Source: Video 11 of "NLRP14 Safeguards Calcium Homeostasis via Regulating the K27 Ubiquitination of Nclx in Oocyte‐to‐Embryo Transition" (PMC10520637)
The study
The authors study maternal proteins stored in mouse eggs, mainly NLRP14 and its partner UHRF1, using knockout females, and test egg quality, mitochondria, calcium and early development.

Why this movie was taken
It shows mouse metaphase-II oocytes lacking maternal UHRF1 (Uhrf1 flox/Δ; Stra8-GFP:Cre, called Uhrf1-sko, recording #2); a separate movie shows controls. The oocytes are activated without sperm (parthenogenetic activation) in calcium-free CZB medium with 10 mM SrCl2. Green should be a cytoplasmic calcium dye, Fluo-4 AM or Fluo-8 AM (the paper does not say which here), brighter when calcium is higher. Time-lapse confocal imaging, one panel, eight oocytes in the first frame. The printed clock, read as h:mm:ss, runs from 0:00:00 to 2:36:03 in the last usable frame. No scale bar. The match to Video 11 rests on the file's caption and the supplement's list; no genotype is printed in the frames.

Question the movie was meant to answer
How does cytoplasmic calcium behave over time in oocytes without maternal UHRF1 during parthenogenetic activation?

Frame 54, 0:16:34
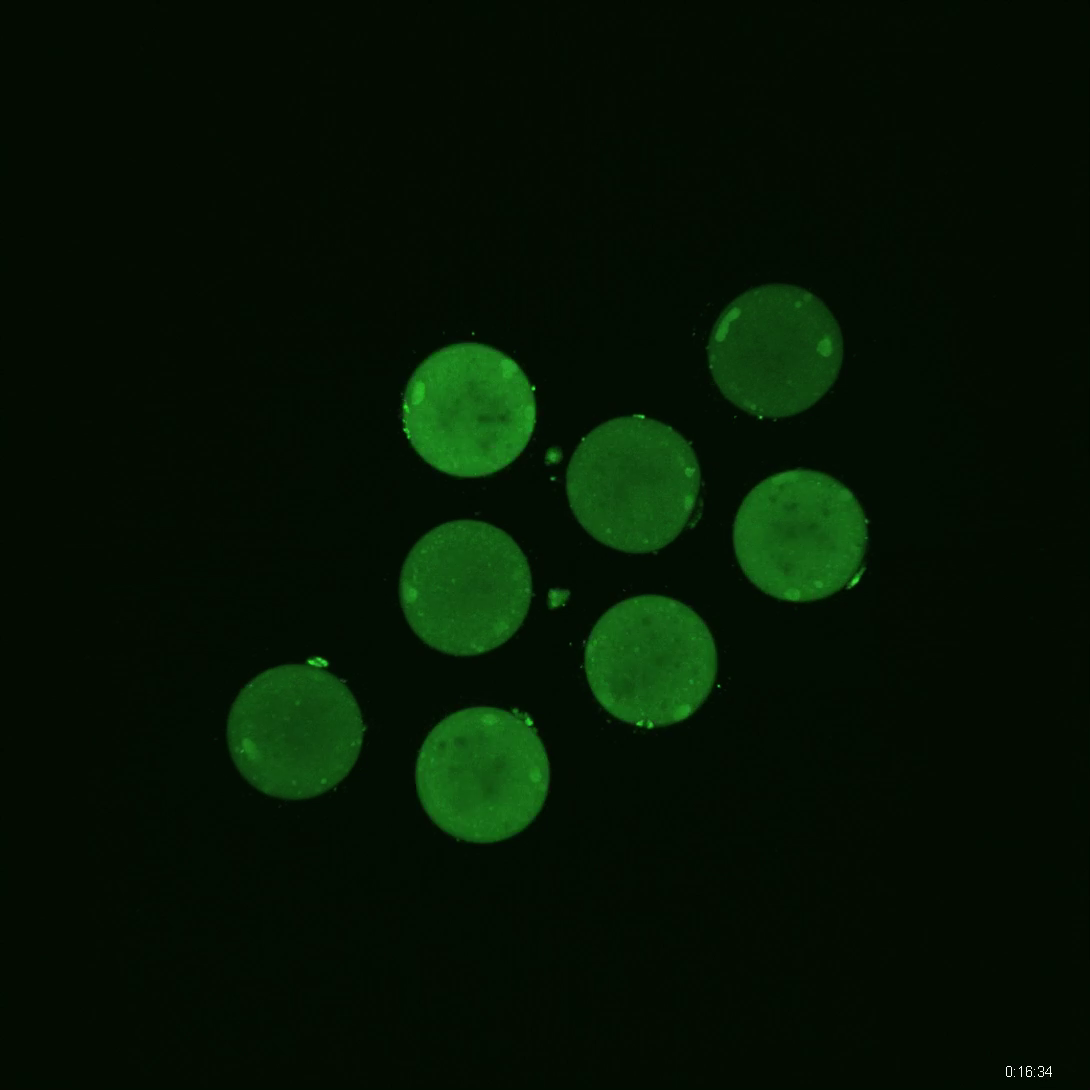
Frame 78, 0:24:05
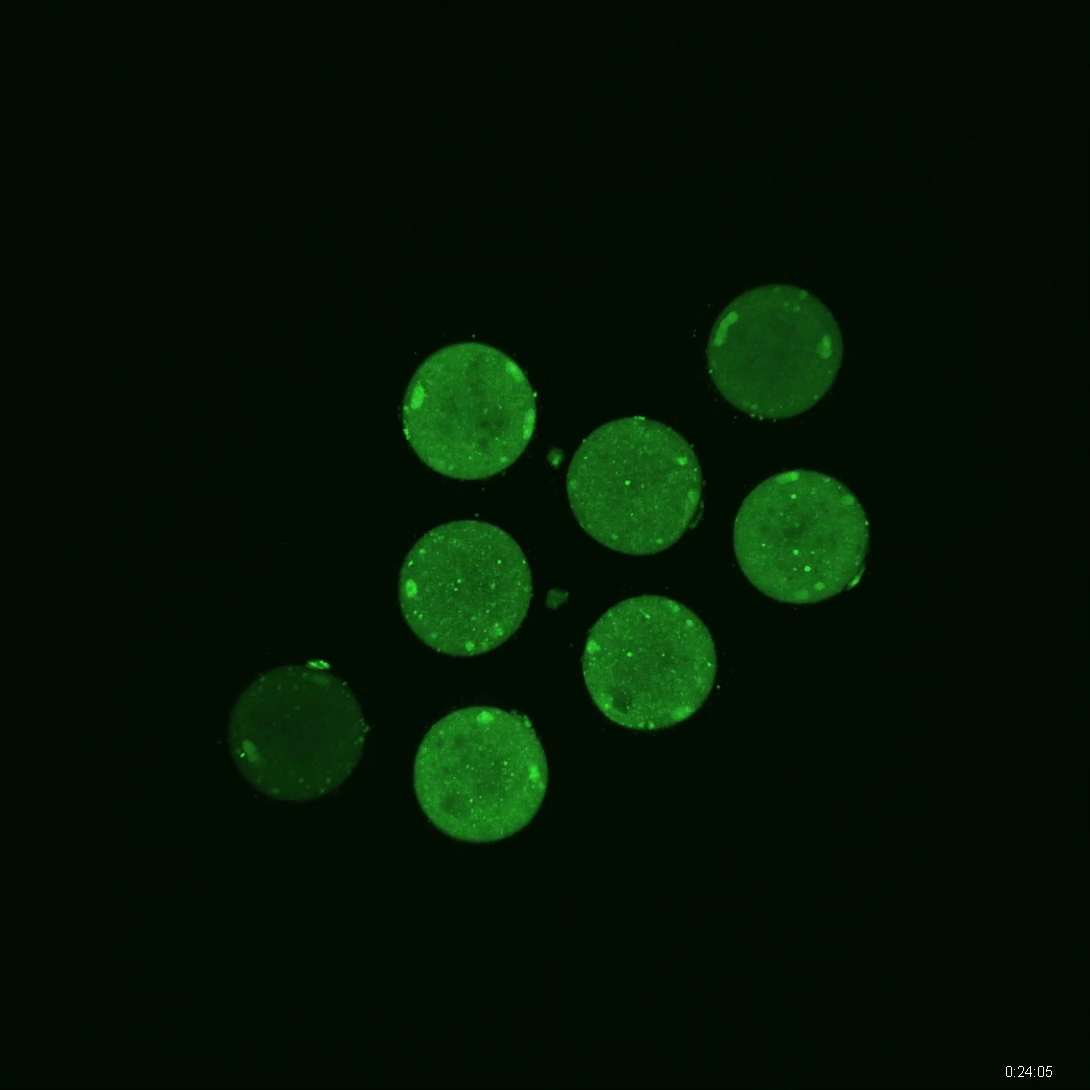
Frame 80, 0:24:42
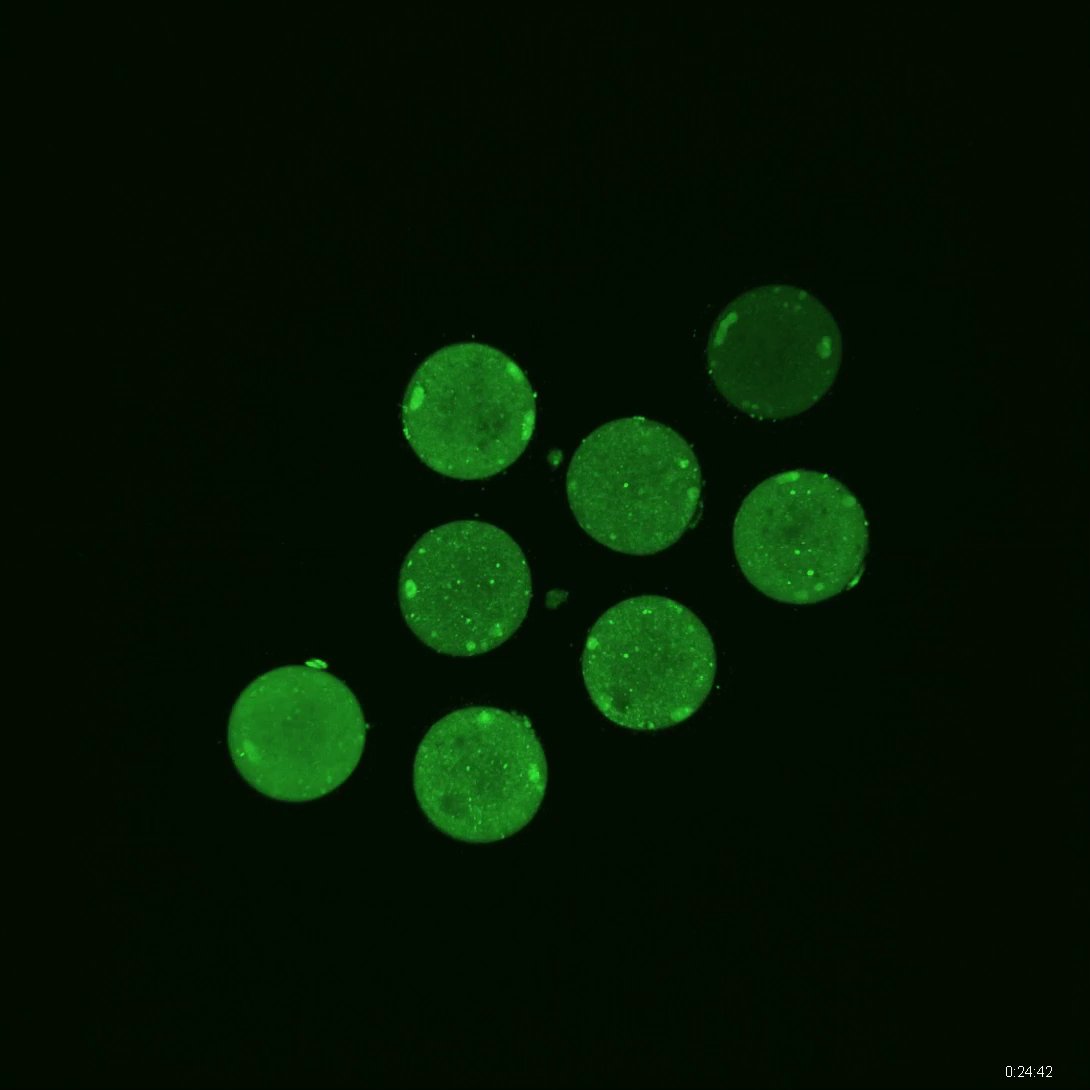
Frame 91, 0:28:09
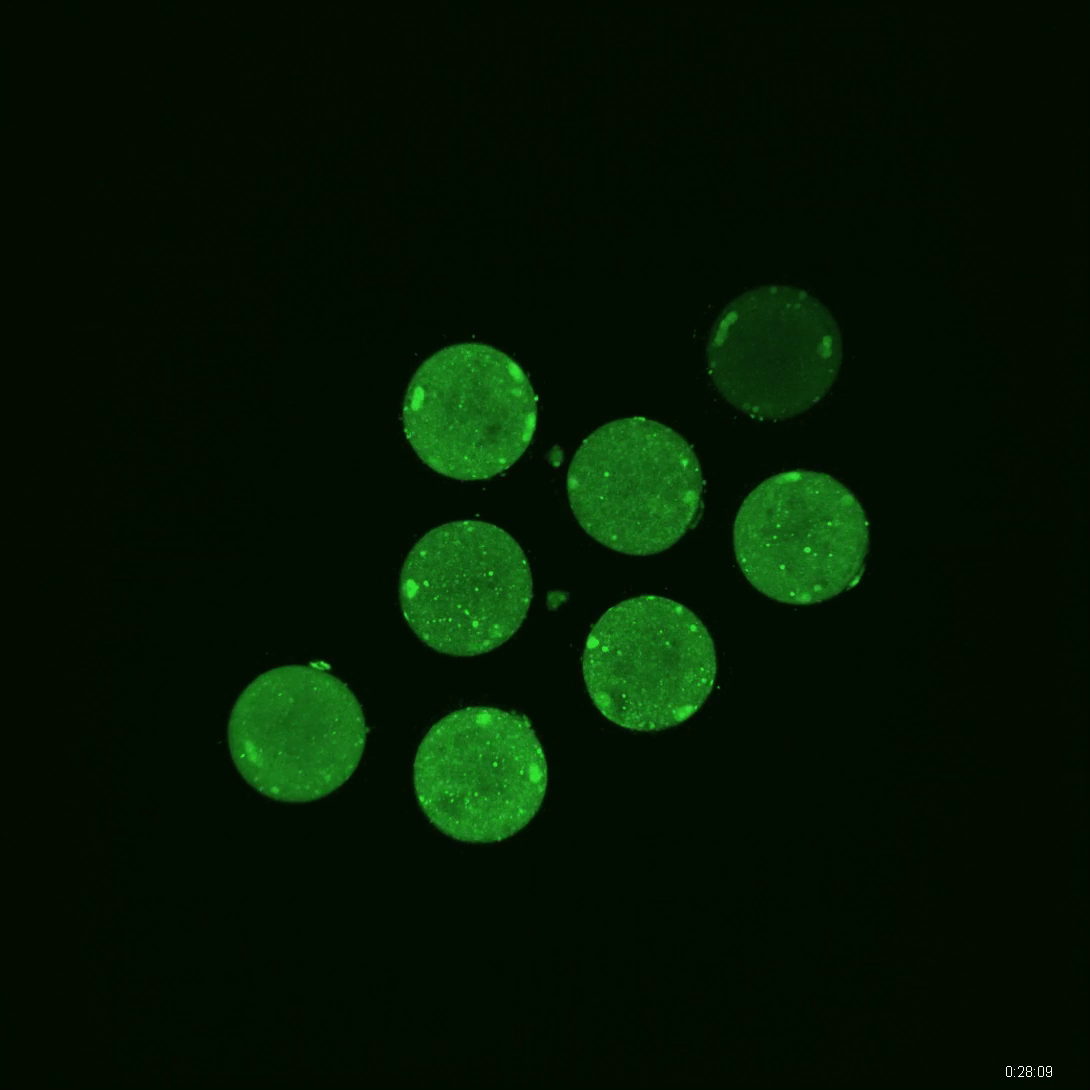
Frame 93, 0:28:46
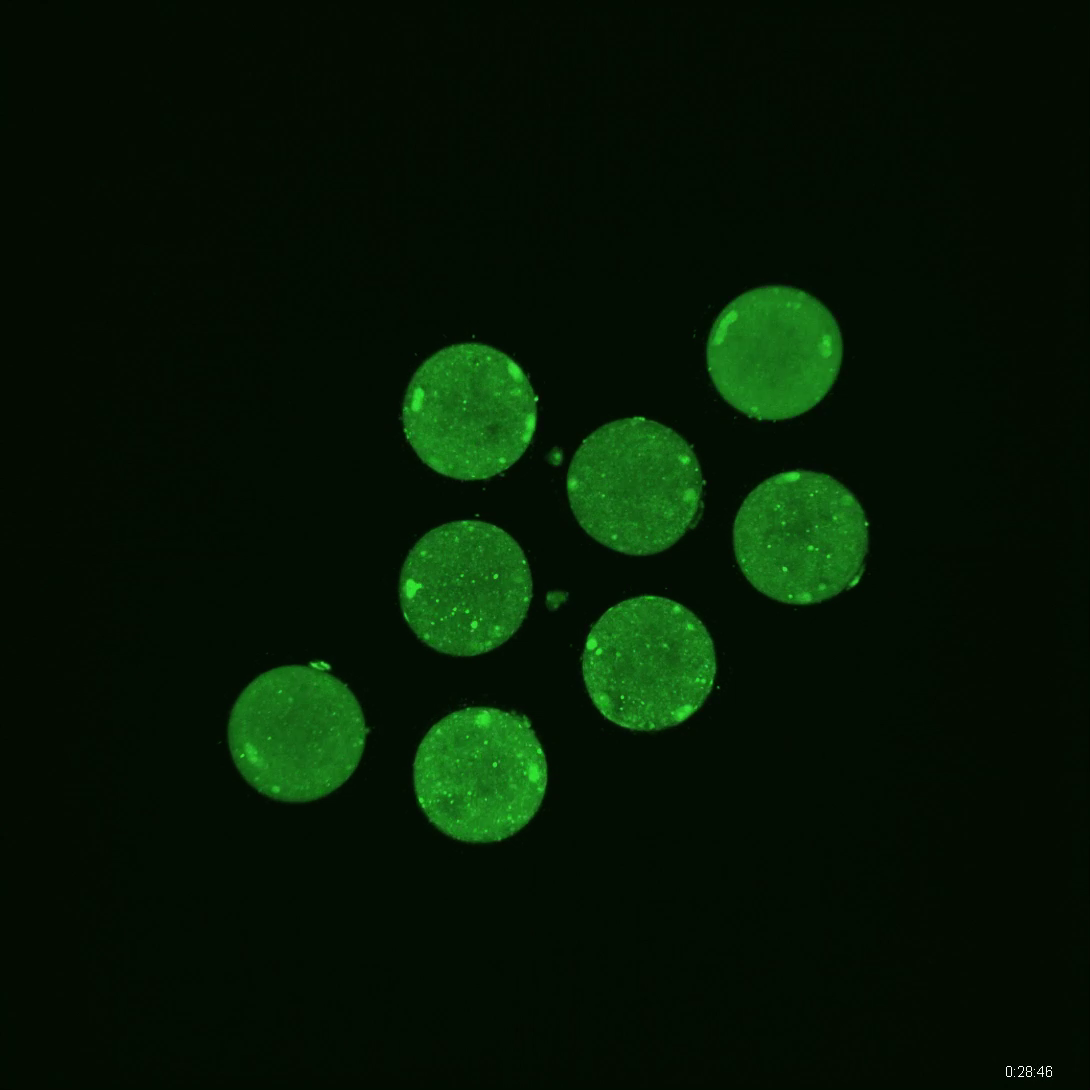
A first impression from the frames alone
First-plateau length seems to predict the size of later pulses. Seen: the two outlying eggs have the dimmest first plateaus at 0:16:34 and are the first to clear, yet their later pulses saturate the dye. The central egg (plateau to about 1:10:30) and its neighbour (to about 1:34) stay elevated longest. Every later pulse sampled in these two is moderate and unsaturated (for example frames 328, 357, 385, 414, 442, 471 and 476). Pulse rate does not explain this: the central egg began pulsing quickly, while its neighbour's sampled pulses are about as sparse as those of saturating eggs. Inference: a long open-store phase may leave a lasting state, such as a partly emptied store, fewer or desensitised IP3 receptors, lost calcium, or lost or compartmentalised dye. Established: sustained IP3-receptor activity can lower receptor number in eggs.

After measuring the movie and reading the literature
Long first calcium rise does not predict small pulses
In one recording, the two of seven eggs with the longest first calcium rise never reached pulses bright enough to saturate the display, but a third egg with a short rise did not either, and across 17 knockout eggs in two recordings the length of the rise did not predict the final pulse size.

The test that would settle the proposed mechanism, a measure of store, receptor and dye in each egg, cannot be run on these movies. Only the pattern can be tested, and as a rule it fails.

Strontium makes mouse eggs release stored calcium in pulses. Many eggs lacking UHRF1 first stay elevated for a long time. The first reader proposed that a longer elevation predicts smaller later pulses.

The picture is partly right. In Video 11, the central egg and its neighbour stay elevated longest of the seven surviving eggs, to 71 and 94 min, and never saturate the display; four of the other five do. A fifth, elevated for 27 min, does not. All seven begin unsaturated and grow. At the first short pulse the longest-elevated egg is the highest of seven. By the last pulse the correlation is negative but weak (-0.48, p 0.28). In the reader's favour, at matched pauses of 7.5-10.5 min all five pulses from the two eggs are 173-194, while eight of ten from the other eggs are at least 202. Pause length therefore does not explain the contrast, although it accounts for about half the variance of unsaturated pulses.

The repeat goes the other way. In Video 10, ten knockout eggs, elevation length correlates positively with the first, third and fifth pulses (+0.79, +0.79, +0.74), and the longest-elevated egg is saturated in six of six pulses. Over 17 eggs the correlation with the last pulse is +0.07 (p 0.78). Control eggs have no long elevations and cannot test the idea.

An alternative predictor appears in all three movies: eggs farther on average from the others reach higher last peaks (25 eggs, pooled 0.75, p 0.0002), even after adjusting for distance from the frame centre (0.62). I found this after trying several predictors. It does not hold for the first pulse or for nearest-neighbour distance, and in Video 11 position does not predict resting brightness. Uneven dye uptake or strontium access is an inference. In Video 11, position and elevation length are entangled, so seven eggs cannot separate them.

The paper does not state the relation. Its Figure 6D knockout traces match by timing these two eggs, so readers see the two longest elevations of seven. Figure 4 and Figure S5 show related Fluo-4 experiments without this comparison, and their pulses do not clearly grow, so growth may depend on dye or setup.

Conclusion: a real contrast between two eggs and four others in one movie; not a rule in 17 knockout eggs; cause untested.

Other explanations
1. Lasting memory of a long open-store phase (partly empty store, fewer or desensitised receptors). FOR: 2 of 2 longest eggs in Video 11 never clip, and at matched pauses are lower than 4 of 5 others. AGAINST: the longest has the highest first pulse of 7; Video 10 sign is opposite (6 of 6 pulses clipped in its longest egg); lower-right is unsaturated after 27 min; effect vanishes after adjusting for position (n=7, low power). About 8% as a general rule.
2. Pulse rate or pause. FOR: in Video 11 pause alone gives R2 0.49 of 31 unsaturated pulses, elevation alone 0.00; Central has the shortest median pause (5.0 min). AGAINST: matched-pause contrast above; only R2 0.14 in Video 10 (61 pulses), equal to elevation length there, and adding elevation raises it to 0.32 with a positive sign. Clipped pulses were left out, which biases R2. A contributor only.
3. Position, dye or illumination. FOR: the three-movie relation. AGAINST: as listed under best explanation. Frame-centre distance adds nothing once crowding is included (-0.31, p 0.16), which lowers the illumination version. About 50% as a contributor; mechanism untested.
4. Clipping and unequal recording time. SEEN: 4 of 7 eggs clip, so their true heights are unknown; the neighbour has 5 pulses, Central 11. This sharpens the two classes but cannot create the difference between clipped and unclipped eggs.
5. Drift. Video 11 eggs move about 10 px or less; Videos 9 and 10 drift about 45 px and were tracked. Excluded.

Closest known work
PMC10520637 (source, opened): nearest; plots the same two eggs and reports the long elevation after UHRF1 loss. It differs in giving no per-egg correlation. Left as new here: only a negative per-egg check.
PMC10209520 (opened by keyword): independent oocyte Uhrf1 knockout with mislocalised mitochondria and endoplasmic reticulum; the keyword search returned no calcium recording.
PMC7846092 (passages opened): strontium activation of mouse eggs with thapsigargin and ionomycin store measurement, the calibration missing here; no elevation-versus-amplitude test in passages read.
PMC7429721 (passages opened): strontium activation with Fluo-4 AM in the activation solution and transporter inhibitors; different question.
Receptor loss after sustained stimulation in eggs is established knowledge; a check returned no openable egg paper testing it.

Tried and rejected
First pulse detector merged Central's pulses and those of Video 10 egg b; rewritten and rerun. Fixed discs gave ragged traces in drifting movies; replaced by tracking. Peak/baseline ratio rejected because clipping compresses it: on that measure Video 11 total elevation vs ratio was -0.89, p 0.02 (n=6 because Central was missed, so not used, but it leans toward the first reader). Nearest-neighbour distance, initial brightness and 7-minute brightness did not predict last peak. Several predictors were tried; p values are uncorrected. My first report said the lower-right egg's matched pulses were smaller without saying that four other eggs were larger; corrected.

